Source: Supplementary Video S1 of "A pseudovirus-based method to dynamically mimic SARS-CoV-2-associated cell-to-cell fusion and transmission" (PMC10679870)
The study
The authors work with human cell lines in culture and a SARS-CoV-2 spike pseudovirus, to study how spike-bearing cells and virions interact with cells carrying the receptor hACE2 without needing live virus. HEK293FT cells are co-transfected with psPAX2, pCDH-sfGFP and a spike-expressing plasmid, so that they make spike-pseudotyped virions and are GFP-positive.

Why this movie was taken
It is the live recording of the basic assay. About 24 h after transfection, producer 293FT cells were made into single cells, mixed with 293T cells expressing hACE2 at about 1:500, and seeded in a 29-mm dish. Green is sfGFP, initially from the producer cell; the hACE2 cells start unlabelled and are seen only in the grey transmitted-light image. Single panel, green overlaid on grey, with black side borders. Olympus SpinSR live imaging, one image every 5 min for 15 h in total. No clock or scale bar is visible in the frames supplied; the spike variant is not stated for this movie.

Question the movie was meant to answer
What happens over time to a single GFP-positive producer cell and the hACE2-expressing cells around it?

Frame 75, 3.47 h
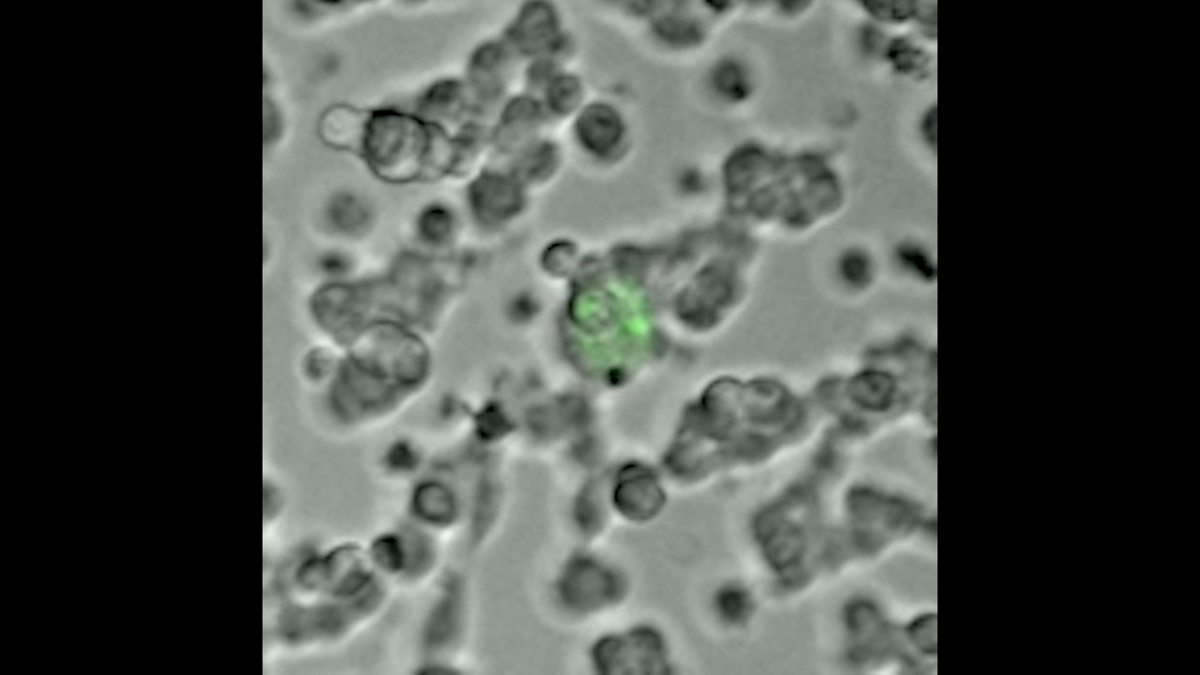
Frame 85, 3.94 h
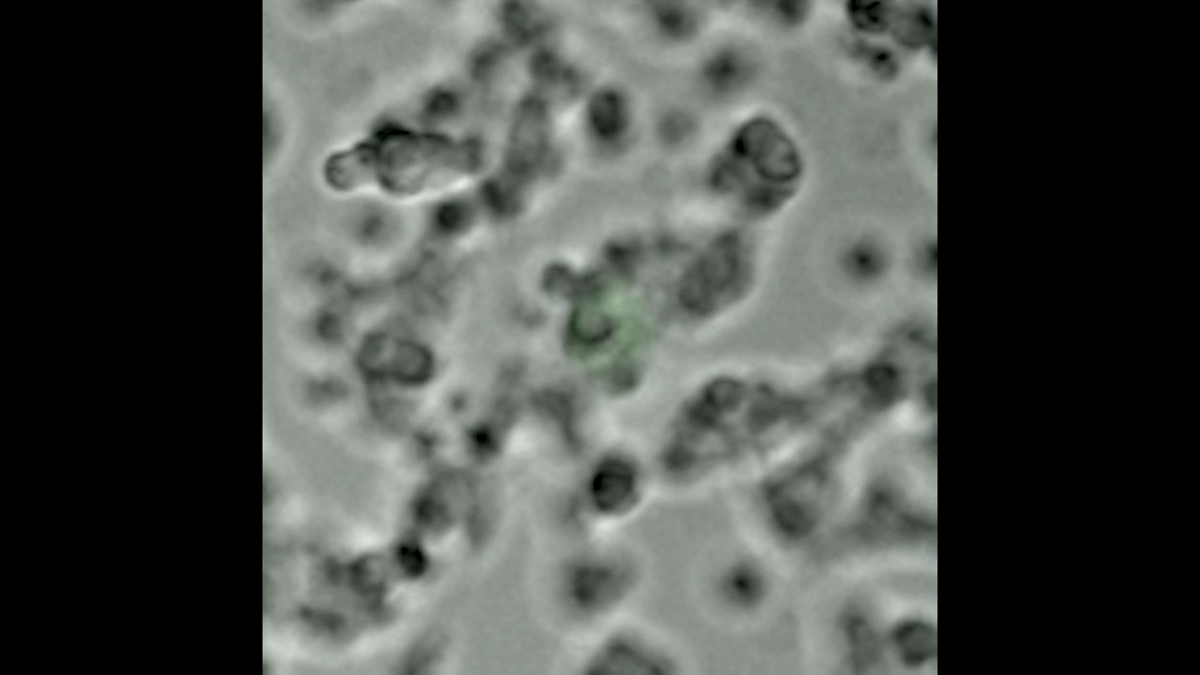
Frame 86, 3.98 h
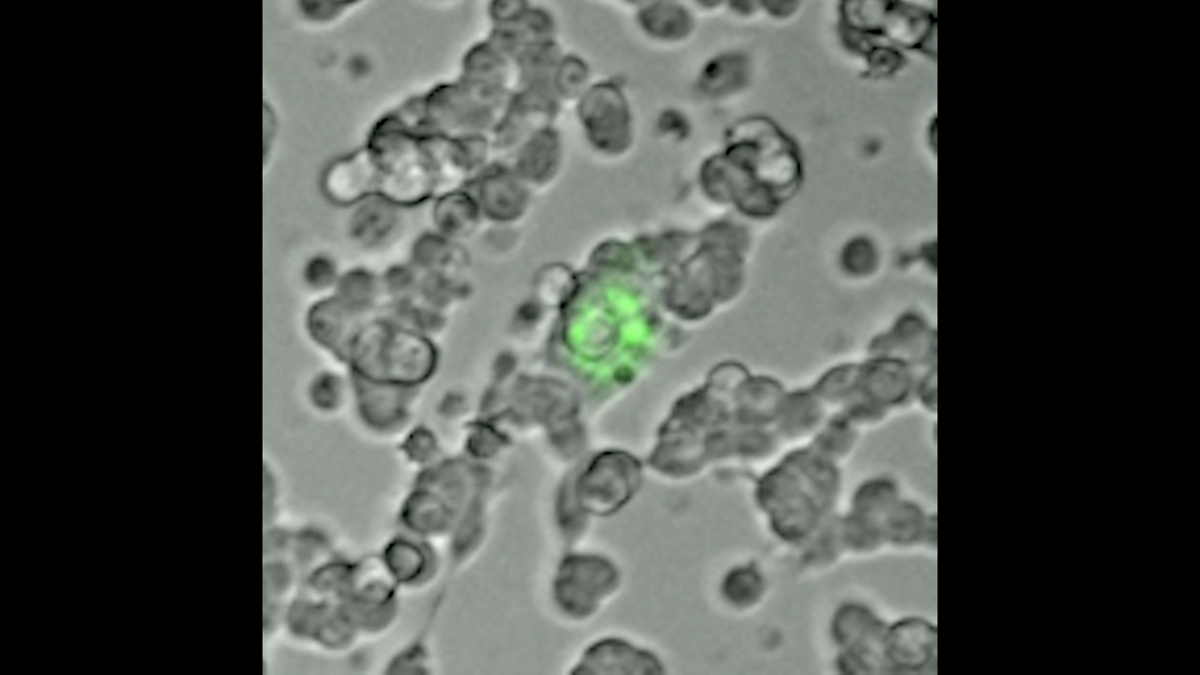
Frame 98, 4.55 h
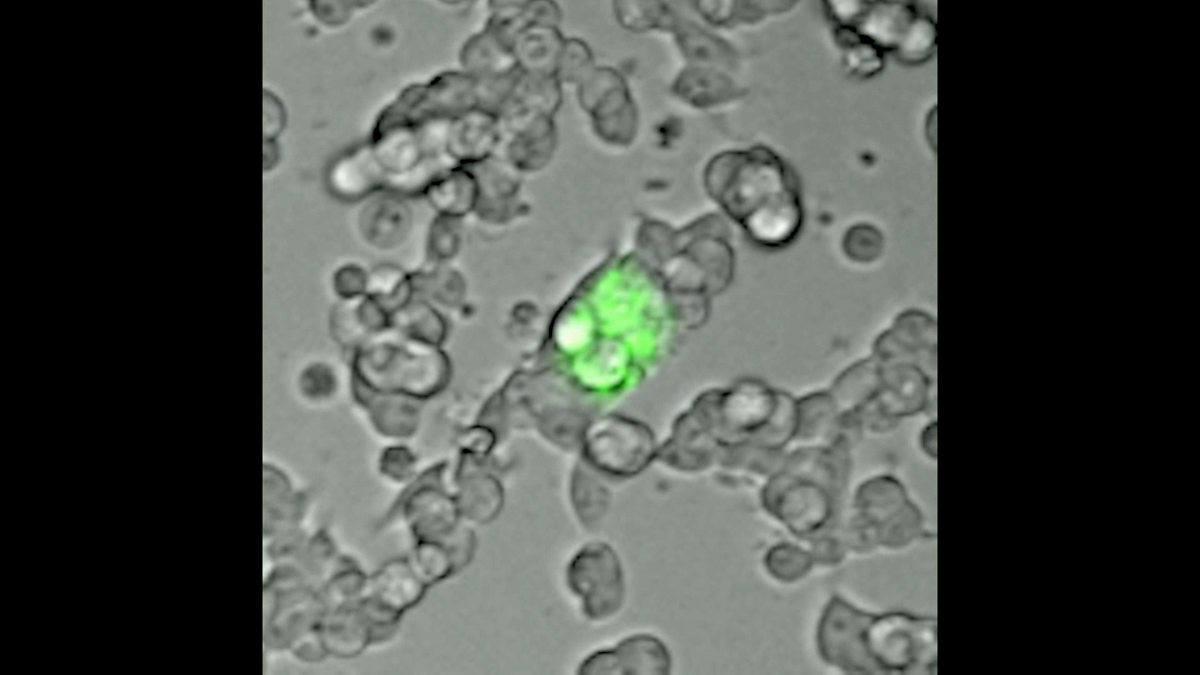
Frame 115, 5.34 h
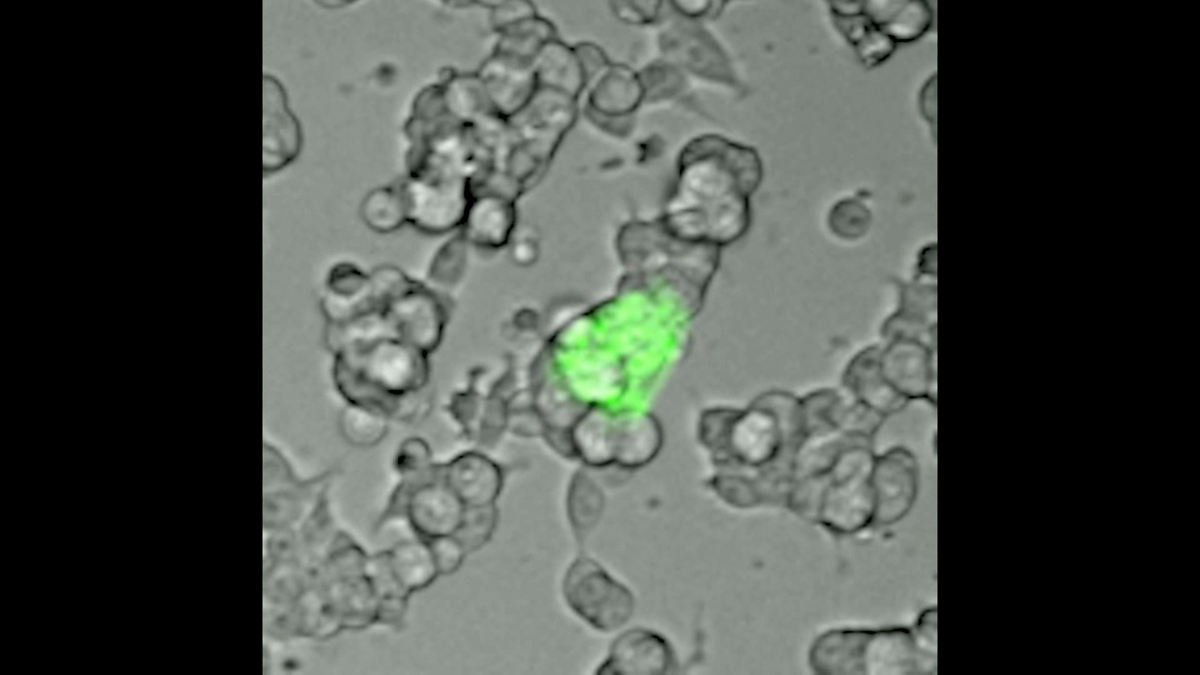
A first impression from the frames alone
A neighbour may be engulfed whole first and fuse later from inside the syncytium. Seen: a round outline stands inside the labelled body from about 3.0 h. It is sfGFP-poor at 3.98 h, bordered by bright sfGFP at 4.27-4.69 h, a smooth sphere as bright as or brighter than its surroundings by 5.34-5.53 h, and its rim is gone by 6.0 h. A nucleus does not fit, because free sfGFP enters nuclei. Established: spike syncytia formed by other cells can internalise whole cells. Inference: if a cell is enclosed by invagination, the vacuole membrane keeps the host surface face toward the inner cell, so spike would still meet hACE2 and could fuse from within. That would be a route distinct from edge-to-edge fusion. A collapsing vacuole or an overlying cell that fused at its underside remains possible.

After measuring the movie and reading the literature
Round cell overlaps syncytium; filling not shown
In one movie, one round cell-sized body comes to overlap a green virus-fused cell, but the reported filling with green cannot be read because the picture saturates there, its outline does not vanish by 6 h, and part of it later lies outside the green, so swallowing followed by fusion from inside is not supported.

The tests that would decide this, a z-stack and a second colour in the recipient cells, cannot be run here; the green channel is also clipped over much of the body after 4 h. What follows is 1 body in 1 movie.

Seen. A rimmed, cell-sized body stands within the outline of the spike syncytium from about 2.8 h and can be tracked to 6.8 h. A small sfGFP-poor core moves with it and reads 0.34-0.58 of the surrounding syncytium from 3.4 to 4.7 h. That part of the first report holds.

The filling does not. In the frames said to show it, 43-64 % of the body's inner pixels are clipped because the grey image is bright there, and on the rest the core is still 0.45-0.57. A later climb to about 1.0 near 6 h rests on 1-3 % of the pixels and is followed by low values. The rim is weaker but present after 6 h. From 6.4 h the body crosses the green border: 0.35-0.39 of its inner disc has no green at 6.75 h, in 4 of 4 tracker settings, falling to about 0.15 at 7.0 h. The change at 3.98 h coincides with a refocus.

Tracked backward, 2 of 2 settings reach a rimmed cell with no green at 0.8 h, though the link is weak at 2.0-2.8 h. Its green then rises with overlap. Bright rimmed discs of this size occur outside the green in 5 of 5 frames sampled. The best reading is a neighbour lying on or pressed into the syncytium, about 60 %.

Evidence against that: green at the place rose to 1.06-1.17 as the body arrived, and green in the backward-tracked cell rose from 1.6 h. Early fusion at an edge or underside, with the cell staying round, is therefore a serious rival, about 24 %. A second sphere that I first used as a control lost its track and is withdrawn. Unfused cell-in-cell is not excluded. Fusion from inside a vacuole has no direct support, about 4 %.

The paper, read in full with all its figures, does not mention such a body. Its nuclei are GFP-bright, so the dark core is not a nucleus. The nearest opened paper describes spike syncytia internalising leukocytes. Nothing in this movie adds to it.

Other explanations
1. Neighbour that opened to the syncytium early at its edge or underside and stayed round (about 24 %). For: green rises in the backward-tracked neighbour at 1.6-2.4 h and at the fixed place on arrival; lumps inside the outline. Against: poor core to about 5.6 h; between frames 86 and 90 the bright lump keeps its place while the body moves about 20 px; no green in over a third of the disc at 6.75 h.
2. Unfused enclosed cell, plain cell-in-cell (about 7 %). For: outline within the syncytium, poor core. Against: border crossing at 6.4-7.0 h.
3. Enclosed first, fused later from within, the proposal (about 4 %). For: cell-sized, inside the outline. Against: no filling readable, rim persists, border crossing, and green near it early rather than late.
4. Fluid vacuole (about 4 %). Against: granular, cell-sized, tracks back to a cell. PMC8104966 reports heavy vacuolisation of syncytia at 48 h, much later.
5. Nucleus (about 1 %). Against: Fig. 1D nuclei are brighter than cytoplasm in GFP.

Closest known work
Nearest opened: PMC12656845, a review describing Zhang et al. 2021, in which spike-made 293T-ACE2 syncytia internalise leukocytes that die. Same: spike syncytia taking in whole cells. Differs: leukocytes, death, no later fusion from inside.
PMC8534218 (opened): cell-in-cell review; same spike result, and EBV 'in-cell infection'. Differs: no cell fusion from within.
PMC10907354 (opened): entosis review; inner cells die, divide or escape; nuclear fusion mentioned. Differs: no viral fusogen.
PMC8104966 (opened): spike-ACE2 synapse-like contacts precede fusion pores at cell contacts; vacuolised syncytia at 48 h. Differs: no enclosure in the passages read.
Zhang 2021 and Ni 2015 themselves not found and not opened. Left as new: nothing that this movie shows; enclosure followed by fusion from within would be new as far as the searches reached, but it is not shown.

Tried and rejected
Second bright sphere at (570-589,327-333), 4.3-5.25 h, as an internal control: withdrawn. In 2 of 2 settings the track loses its rim at frame 116 (score 47-50 to 21) and does not follow it outside, so its identity with the sphere outside is not established; it was also 55-85 % clipped. Its own fate (left or fused) is unresolved.
Hand-circle inside/ring ratios: 0.37-1.30, dependent on placement. Tracker at defocused frames 81-85 slips; not used. First tracker run gave no output. Fixed-position core search caught syncytium edges, replaced by a check. 'Core is only clipping' rejected: present at 3.4-4.0 h where clipping is 0-3 %. Focus as a depth test not used: drift direction unknown. Fig. 1B GFP-only panels too small. My earlier '31-48 rimmed spheres' counted any weak rim; replaced by the stricter count.

